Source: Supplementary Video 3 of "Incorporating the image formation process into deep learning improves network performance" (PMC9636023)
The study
The authors test a deep learning method, Richardson–Lucy network (RLN), for 3D deconvolution (computational removal of blur) of fluorescence microscopy volumes, and compare it with classic Richardson–Lucy deconvolution (RLD) and other networks.

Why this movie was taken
To compare processing methods on a living C. elegans embryo with GFP-labelled histone marking nuclei (caption: H2B-GFP; methods: strain BV24, HIS-72::GFP). No treatment is described. It was imaged by dual-view light-sheet microscopy (diSPIM, 0.8/0.8 NA), one volume per minute. Grey brightness is GFP signal. Four columns show the same embryo: raw single view, RLD, RLN with one view as input, RLN with two views as input. The caption calls one column dual-view joint deconvolution ground truth; the frame label says only RLD, so the exact type is unsure. Top row: lateral (XY) maximum-intensity projections; bottom row: axial (ZY). Printed clock: 02:19:00 to 07:09:00 hours post-fertilization (hpf). Scale bar 10 µm.

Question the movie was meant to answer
How do the labelled nuclei look over time in each version of the data, in the lateral and axial views?

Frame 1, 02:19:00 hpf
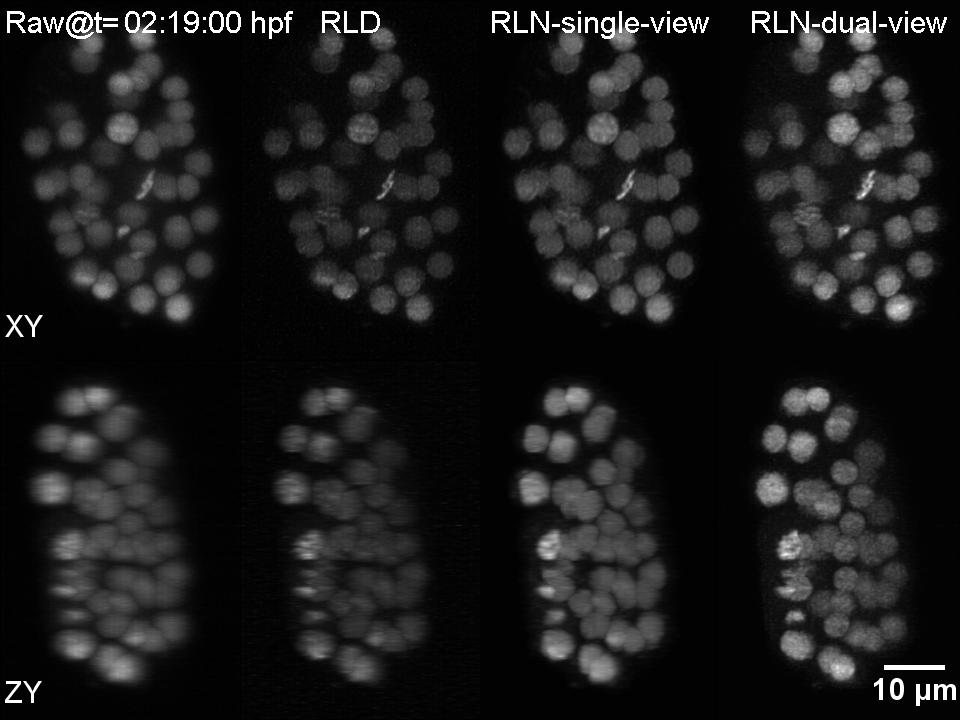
The system is a living C. elegans embryo in its eggshell, where an almost invariant lineage turns one cell into about 550 by mid-embryogenesis. GFP-tagged histone is incorporated into chromatin, so each round signal is one nucleus and its texture reports how condensed the DNA is; membranes, cytoplasm and shell are unlabelled. With no treatment given, the movie follows normal development and tests how faithfully each processing method renders nuclei, especially along the depth axis, as they multiply, shrink and crowd.

At 2 h 19 min the embryo is in its early proliferative phase. Several dozen nuclei, mostly smooth interphase spheres 4–5 µm across, fill the embryo. From known timing, gastrulation is probably under way, though one frame cannot show cells moving inward. Divisions are asynchronous, as expected when lineages keep different cell-cycle lengths. One cell near mid-embryo holds a metaphase plate: its chromatin is a thin bar in the lateral view but a broad patch in the axial view, as a disc seen edge-on and then more face-on should look. Two small compact bars nearby are probably separating anaphase sisters, and a large, bright, grainy nucleus may be entering prophase. Deeper nuclei look dimmer axially, probably from light loss through tissue rather than less histone.

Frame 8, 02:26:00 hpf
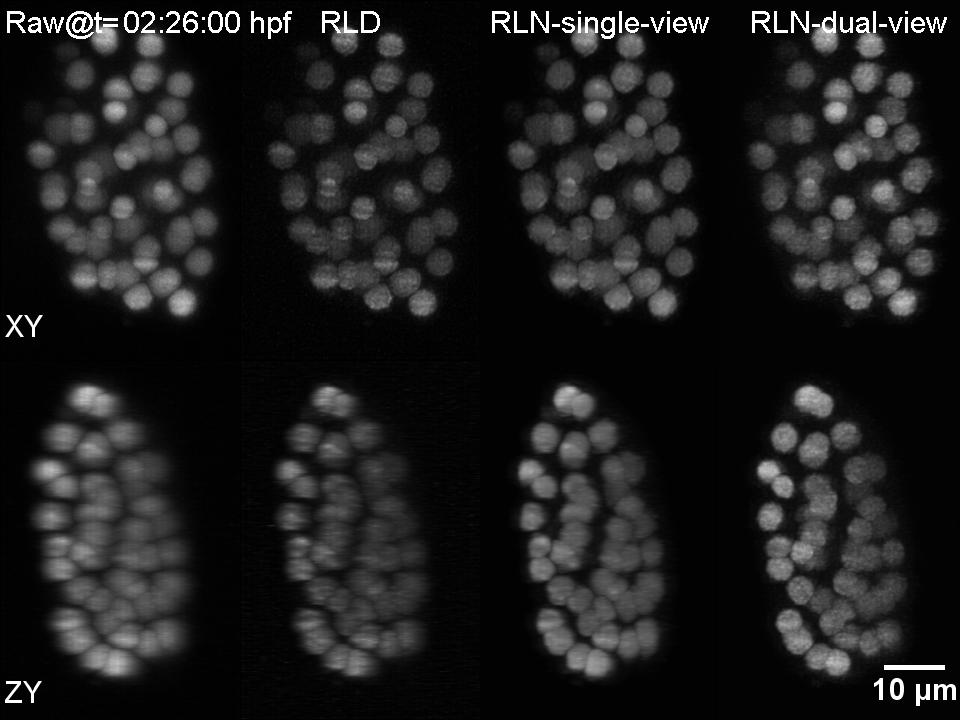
A burst of mitoses among cells on the better-lit face of the embryo runs to completion, and their daughters re-enter interphase. The large grainy nucleus was indeed in prophase: its chromatin forms a metaphase plate by 2:21, has split into two compact masses by 2:23, and by 2:26 sits in two small, bright, round nuclei. The mid-embryo plate was a step ahead, its sister chromatids already parting at 2:20. Spindle assembly and segregation thus take only minutes. The daughters probably look bright because the histone is still packed into a small volume; nuclear import should re-expand them. No clear plate remains, so these divisions were clustered in time, probably because the cells are close relatives with similar cycle lengths.

Axially, nuclei have also sorted into clearer layers, with a curved nucleus-free lane opening between the middle and deeper rows. Gastrulation movements or post-division nuclear repositioning could cause this; without a membrane label, the lane could be either cytoplasm or space between cells.

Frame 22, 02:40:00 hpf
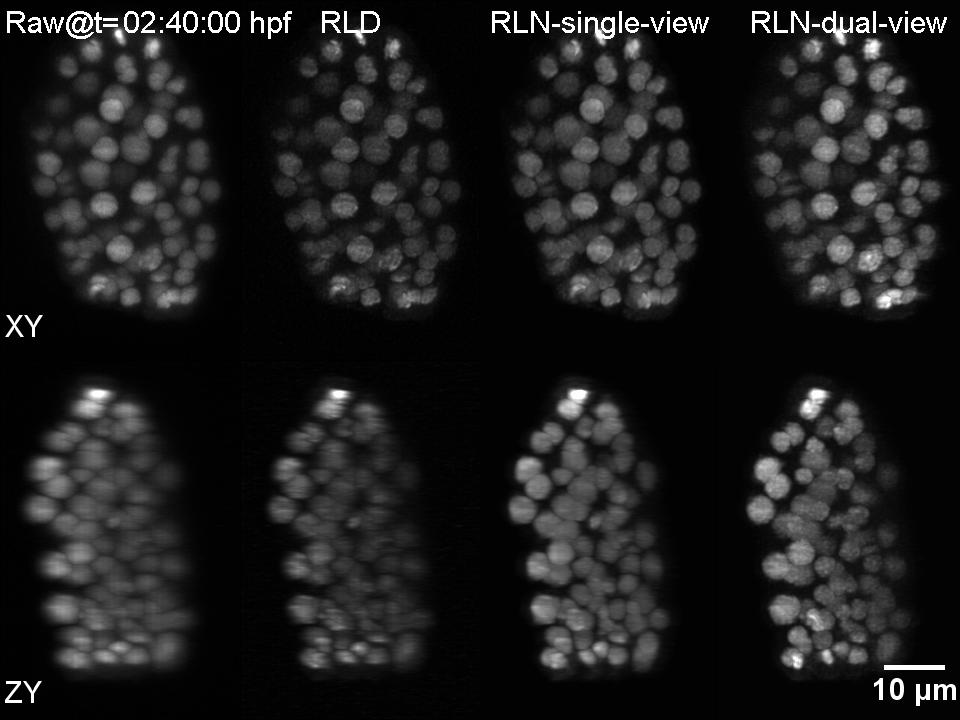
A much larger mitotic wave sweeps through the embryo, mainly in cells along one flank, deeper in and toward one end. Their chromatin is still smooth at 2:28, starts to clump by 2:31, and by 2:33 many nuclei are coarse with threads or already plates. Sharp plates and parting sister sets dominate at 2:35, small paired masses at 2:38, and rounded daughters by 2:40. Such synchrony probably reflects one lineage, most likely AB descendants, running similarly timed cycles.

Many cells on the better-lit face sit the wave out with large, smooth interphase nuclei. Some are probably daughters of the earlier burst, now re-expanded by nuclear import as predicted. The new daughters' nuclei are clearly smaller, roughly 3 µm; they are freshly reassembled, and each cell also inherits less cytoplasm.

Cells at both ends lag, with bright compact chromatin still present at 2:40. Axially, daughters now crowd the former nucleus-free lane, so it was transient.

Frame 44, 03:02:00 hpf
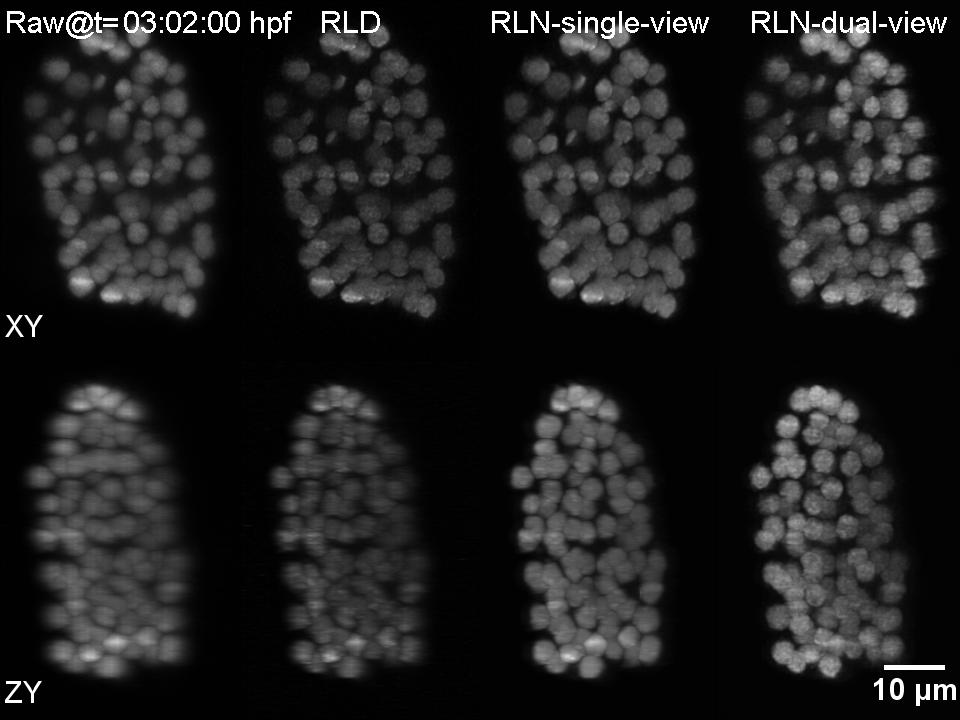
The large cells on the better-lit face that sat out the last wave now take their turn, dividing in sequence along the embryo's long axis. Two near one end show thick, separate chromatin threads at 2:47, the prophase stage. By 2:51 cells nearer that end have parting sister chromatids while cells at mid-embryo still hold plates; at 2:55 the plates lie farther along, and by 2:58 these too have become small compact masses. The axial view places the mitoses in the superficial layer. A staggered lineage clock probably explains this order better than a signal spreading between cells; the cells may be non-AB, such as MS or C descendants, but that is a guess.

By 3:02 most nuclei are smooth, interphase and more uniform in size, the large ones having been replaced by smaller daughters. A few dim, compact bars in a sparsely nucleated region suggest late mitoses there. Toward the other end, nuclei line up in transverse rows, perhaps reflecting cell rearrangement or aligned divisions.

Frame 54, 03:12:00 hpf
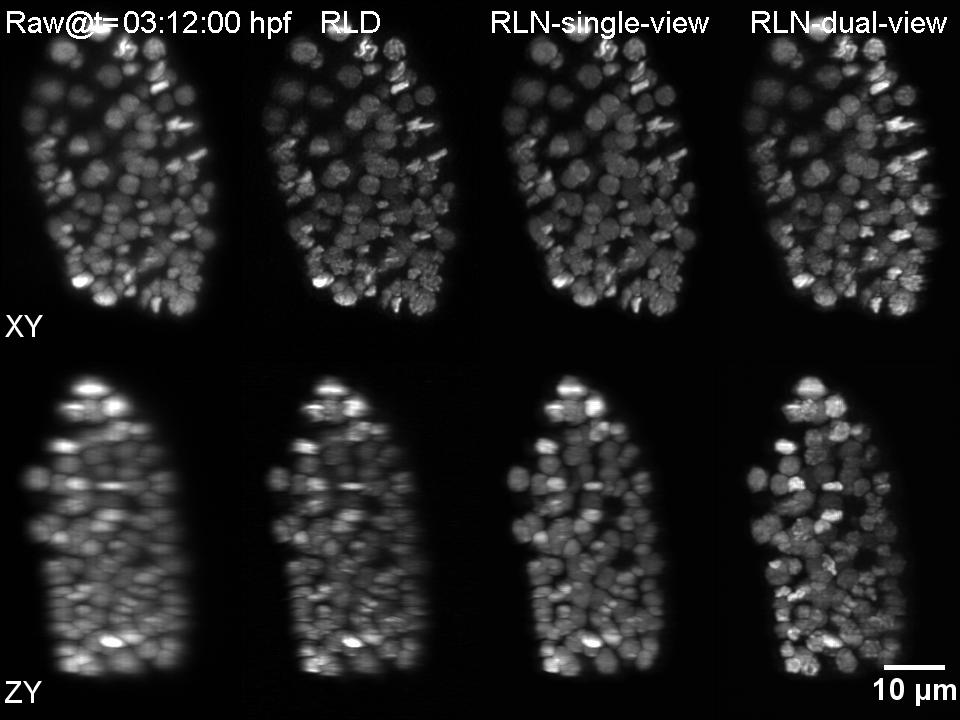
The next large mitotic wave crosses the embryo about 35 minutes after the last one. That interval fits one cell cycle of the same, probably AB-derived, population. Nuclei are nearly all smooth until 3:05. By 3:07 chromatin clumps at the crowded end and a lone plate appears near the opposite end. At 3:09 plates fill the crowded end while flank cells farther along are still coarse. By 3:12 that end holds mostly small daughter masses, and the flank now carries the plates. The delay is only about three minutes, so slight differences in cycle length between sublineages probably explain it.

Many flank plates lie across the embryo's long axis, so those cells should divide roughly lengthwise. Axially, mitoses span most depths, unlike the superficial burst before.

Large, smooth nuclei at mid-embryo and in the sparse region sit this out; some are probably products of that recent burst. A few nuclei at the crowded tip are only now condensing, so that end is not fully synchronous. The transverse rows have broken up as cells divide.

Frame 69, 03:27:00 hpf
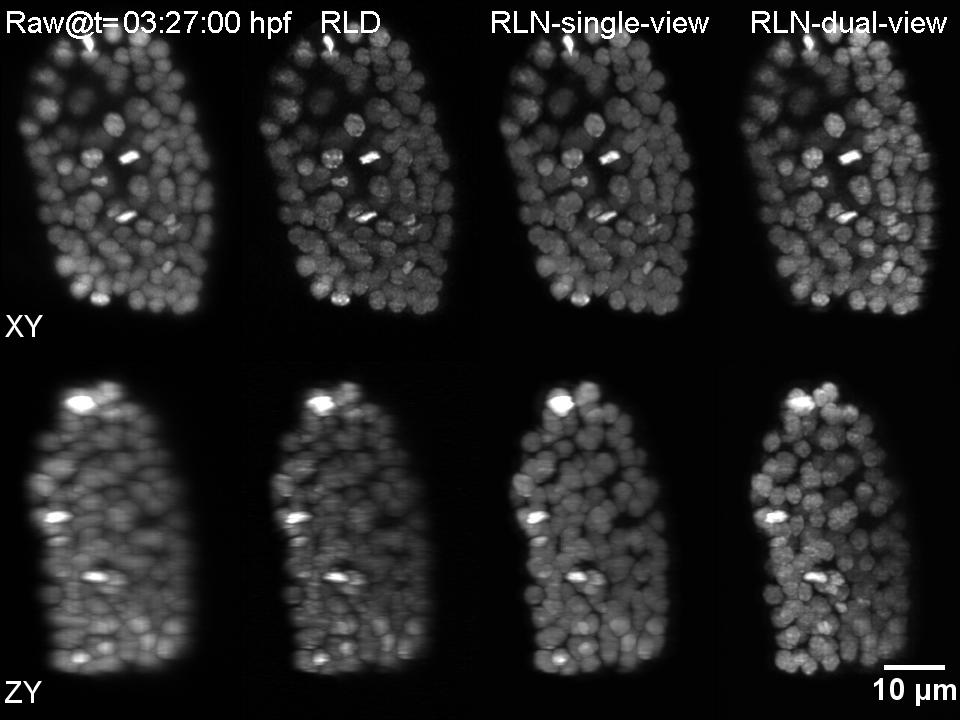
The large, probably AB-derived wave finishes, and the cells that sat it out begin to divide. At 3:15 plates or early sister masses still mark the tip beyond the flank and the last cells at the crowded end. By 3:19 few remain, and by 3:22 the flank is packed with smooth interphase nuclei only about 3 µm across. A straggler at the crowded end still held a plate at 3:19 and parted its sisters only around 3:20–3:22, so synchrony within the wave is loose.

A larger mid-embryo nucleus leads the next round: its chromatin clumps by 3:20–3:22, forms a plate by 3:23 and has parted by 3:25. By 3:27 another has become a thick plate in the superficial layer, and a deeper bar with a fainter partner is probably parting sisters. Two neighbours are still coarse, as in prophase, and another mitotic figure sits near the opposite tip. This start comes roughly 35 minutes after the earlier superficial burst began, so these may be its daughters, keeping their out-of-phase clock. The dark zone around the mid-embryo plate probably reflects a larger cell's unlabelled cytoplasm. Nuclei in the sparse region remain large, with no clear plate.

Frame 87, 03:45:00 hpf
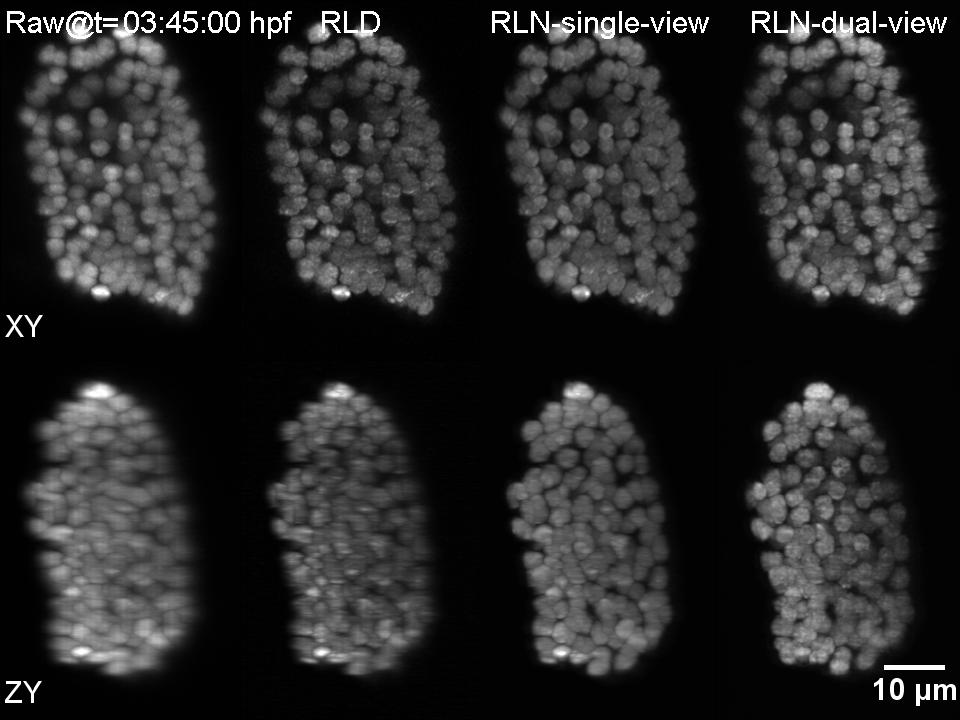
The out-of-phase population completes its division round, and the embryo then pauses in near-uniform interphase. After the leading divisions of 3:23–3:27, thin plates are scattered by 3:30 through mid-embryo and beside the sparse region, and by 3:33 many have become small paired masses. Mitotic figures peak near 3:33, about 40 minutes after this population's previous peak. The large grainy nucleus bordering the sparse region is among the last, with clumped chromatin at 3:33 and two compact sister masses by 3:36, stacked in the superficial layer axially. A lone deeper cell still holds a plate at 3:41, after nearly all other daughters have rounded at 3:39. Their smaller nuclei now populate mid-embryo and the sparse region's rim. A few large, dim nuclei remain deeper there; a slower-cycling lineage such as gut precursors is a guess, though gut precursors are known to be the first to add a G2 phase (PMC9641140).

By 3:45 chromatin at one corner of the crowded end is coarse, and some flank nuclei look grainier. This probably marks prophase in the earliest cells of the next AB-like wave. One bright nucleus at that end's edge is about as large as its neighbours and looks ordinary axially, so it is most likely an interphase nucleus lying at the surface.

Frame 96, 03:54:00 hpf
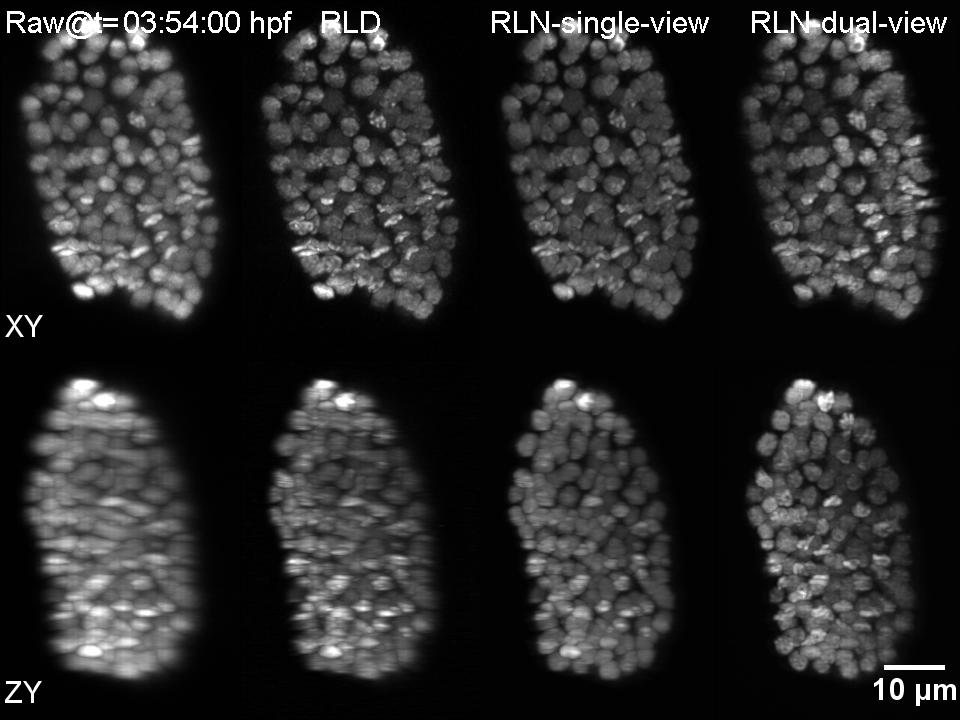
The main, probably AB-derived population enters its next division round, but later than its last interval predicts. A few scouts divide first: scattered plates appear at mid-embryo and along the flank at 3:47–3:49. The mid-embryo figures, mostly superficial in the axial view, become bright compact masses by 3:51 and are daughters by 3:52. The main wave follows, and by 3:54 plates and parting sister sets fill much of the flank and form a band near the crowded end. Many lie across the long axis, so these cells should again divide roughly lengthwise.

The wave is still building at 3:54, already 40 minutes after the last one peaked at 3:14, whereas that interval was about 37 minutes. The grainy chromatin at 3:45 therefore marked mainly early dividers. In C. elegans, cycles lengthen as development proceeds. Longer DNA replication is the likelier reason, because cell-cycle reporters find a clear G1 in very few dividing embryonic cells (PMC9641140).

More nuclei now occupy the sparse region, where one is coarse, as in prophase. The bright nucleus at the crowded end's edge stays bright and undivided through these nine minutes, as expected of an interphase nucleus there.

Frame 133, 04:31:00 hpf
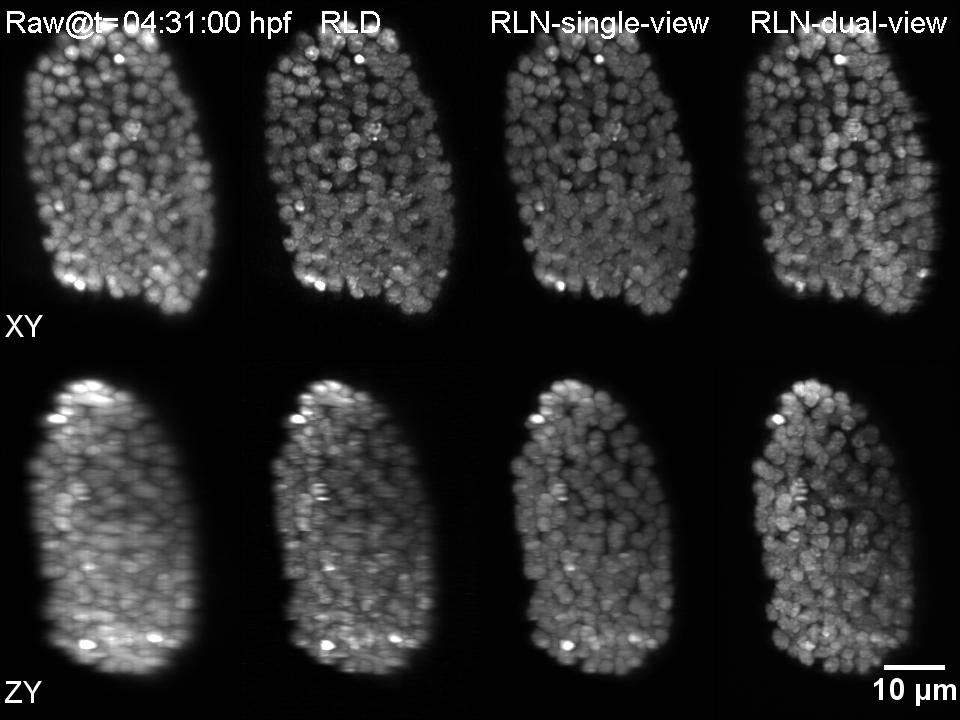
The embryo reaches the peak of its division wave near 3:59, about 45 minutes after the last peak, and then settles into mostly interphase, with more, smaller nuclei (many about 2.5 µm). Mitosis spreads from the flank and crowded end: from 3:56 to 4:00 short plates and parting sisters fill mid-embryo and the opposite half, there mainly in the superficial layer. At 4:06 scattered mid-embryo figures remain and the crowded tip divides; by 4:13 only a few cells, including a mid-embryo cluster, are still mitotic. Nuclei stay mostly smooth through 4:31, so no new round has started half an hour after the peak. One coarse mid-embryo nucleus at 4:31 appears to be in prophase.

Some cells probably die. A round body only about 1.6 µm across sits at the embryo's surface near mid-embryo from about 4:11, at roughly three times the typical nuclear brightness. It neither splits nor re-expands; it keeps its place, then fades within about two minutes at 4:27–4:28. That history fits pyknotic chromatin in a cell corpse being cleared, not mitosis, although no death or engulfment marker is present. A similar body appears in the sparser half by 4:28 and is still bright at 4:31. Embryonic deaths are scored in other work from about 200 minutes after first cleavage (PMC2751444), which suits this age.

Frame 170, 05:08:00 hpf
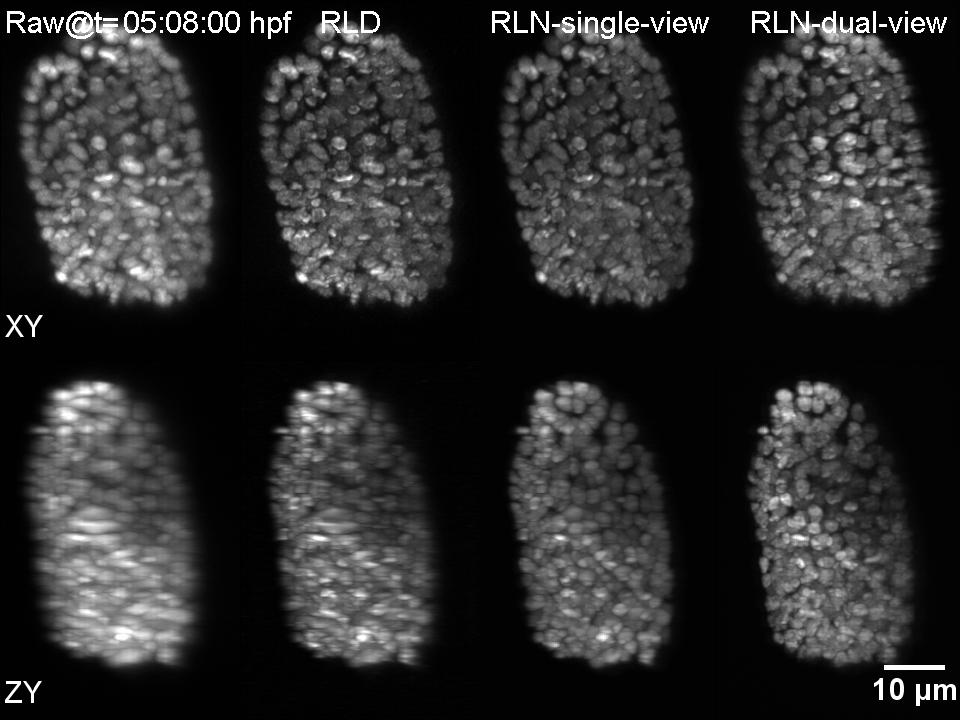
The embryo comes out of its long interphase into a late, looser round of division, while scattered cells probably die. Most nuclei stay smooth through 4:43. The coarse mid-embryo nucleus of 4:31 forms a plate by 4:33 and daughters by 4:34, and another cell nearby holds a bright plate at 4:42. At 4:49 two very bright masses lie about 4–5 µm apart in the superficial mid-embryo layer. They are neighbouring cells in mitosis rather than one cell's sister chromatids: the first has a plate by 4:46 and parts at 4:50, and the second condenses from 4:47 and parts at 4:51–4:52.

Several smaller compact bodies, about 1.2–1.5 µm across, behave differently. The one in the sparser half stays bright and undivided until about 4:38, and others last roughly a quarter of an hour (4:33–4:48 and 4:40–4:54) before fading. Such persistence supports pyknotic nuclei.

From about 4:55 many nuclei toward the crowded end become short, elongated bars. Bars dot the superficial mid-embryo at 5:02, and by 5:08 they extend through the crowded half, many transverse, with parallel plates also in the opposite half at 5:05–5:07. Figures are most numerous around 5:06–5:09, nearly 70 minutes after the last peak, as expected if cycles have lengthened. Some bars may still be interphase nuclei flattened by packing. Wider nucleus-free gaps toward the opposite end suggest rearrangement.

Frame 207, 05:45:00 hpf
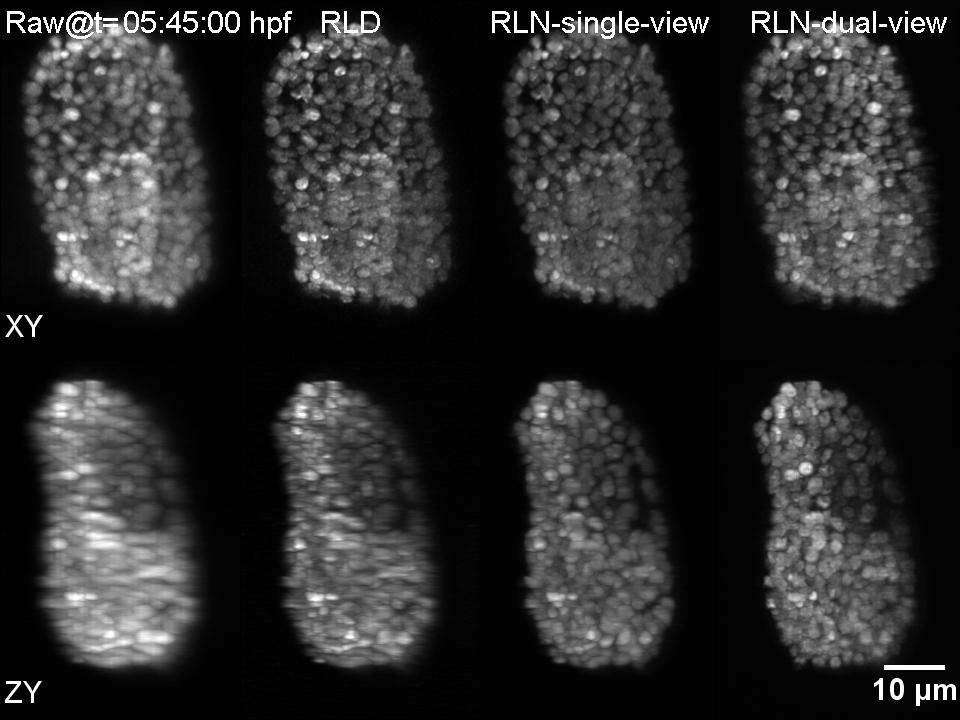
The embryo finishes most of its late divisions and shifts from making cells to shaping tissues. Short, bright chromatin bars still cluster at mid-embryo at 5:14, but they are few by 5:20 and most nuclei are smooth by 5:27. So rapid a loss favours mitosis for many of the 5:08 bars, rather than flattened interphase nuclei.

From about 5:20 the crowded half draws into a dense mass of small nuclei, and by 5:45 its edge is sharp against larger, dimmer, smoother nuclei along one flank. Neural or pharyngeal precursors beside epidermis, with the crowded end as the head, is a likely but unproven reading. Axially, the better-lit face becomes concave near mid-embryo, about 2 µm deep by 5:44, suggesting early ventral bending around enclosure. Deep, large nuclei in the other half spread apart, as expected for growing epidermal or gut cells.

Two bright, round nuclei lie side by side in the sparser half, about 5 µm apart until 5:18, and then separate to opposite sides, reaching about 8 µm at 5:30 and 13 µm at 5:45. Such even separation suggests a left–right pair migrating or being carried outward as the tissue spreads. Their identity is unknown, and they stay round and bright too long for mitosis. Smaller compact bodies could be dying cells.

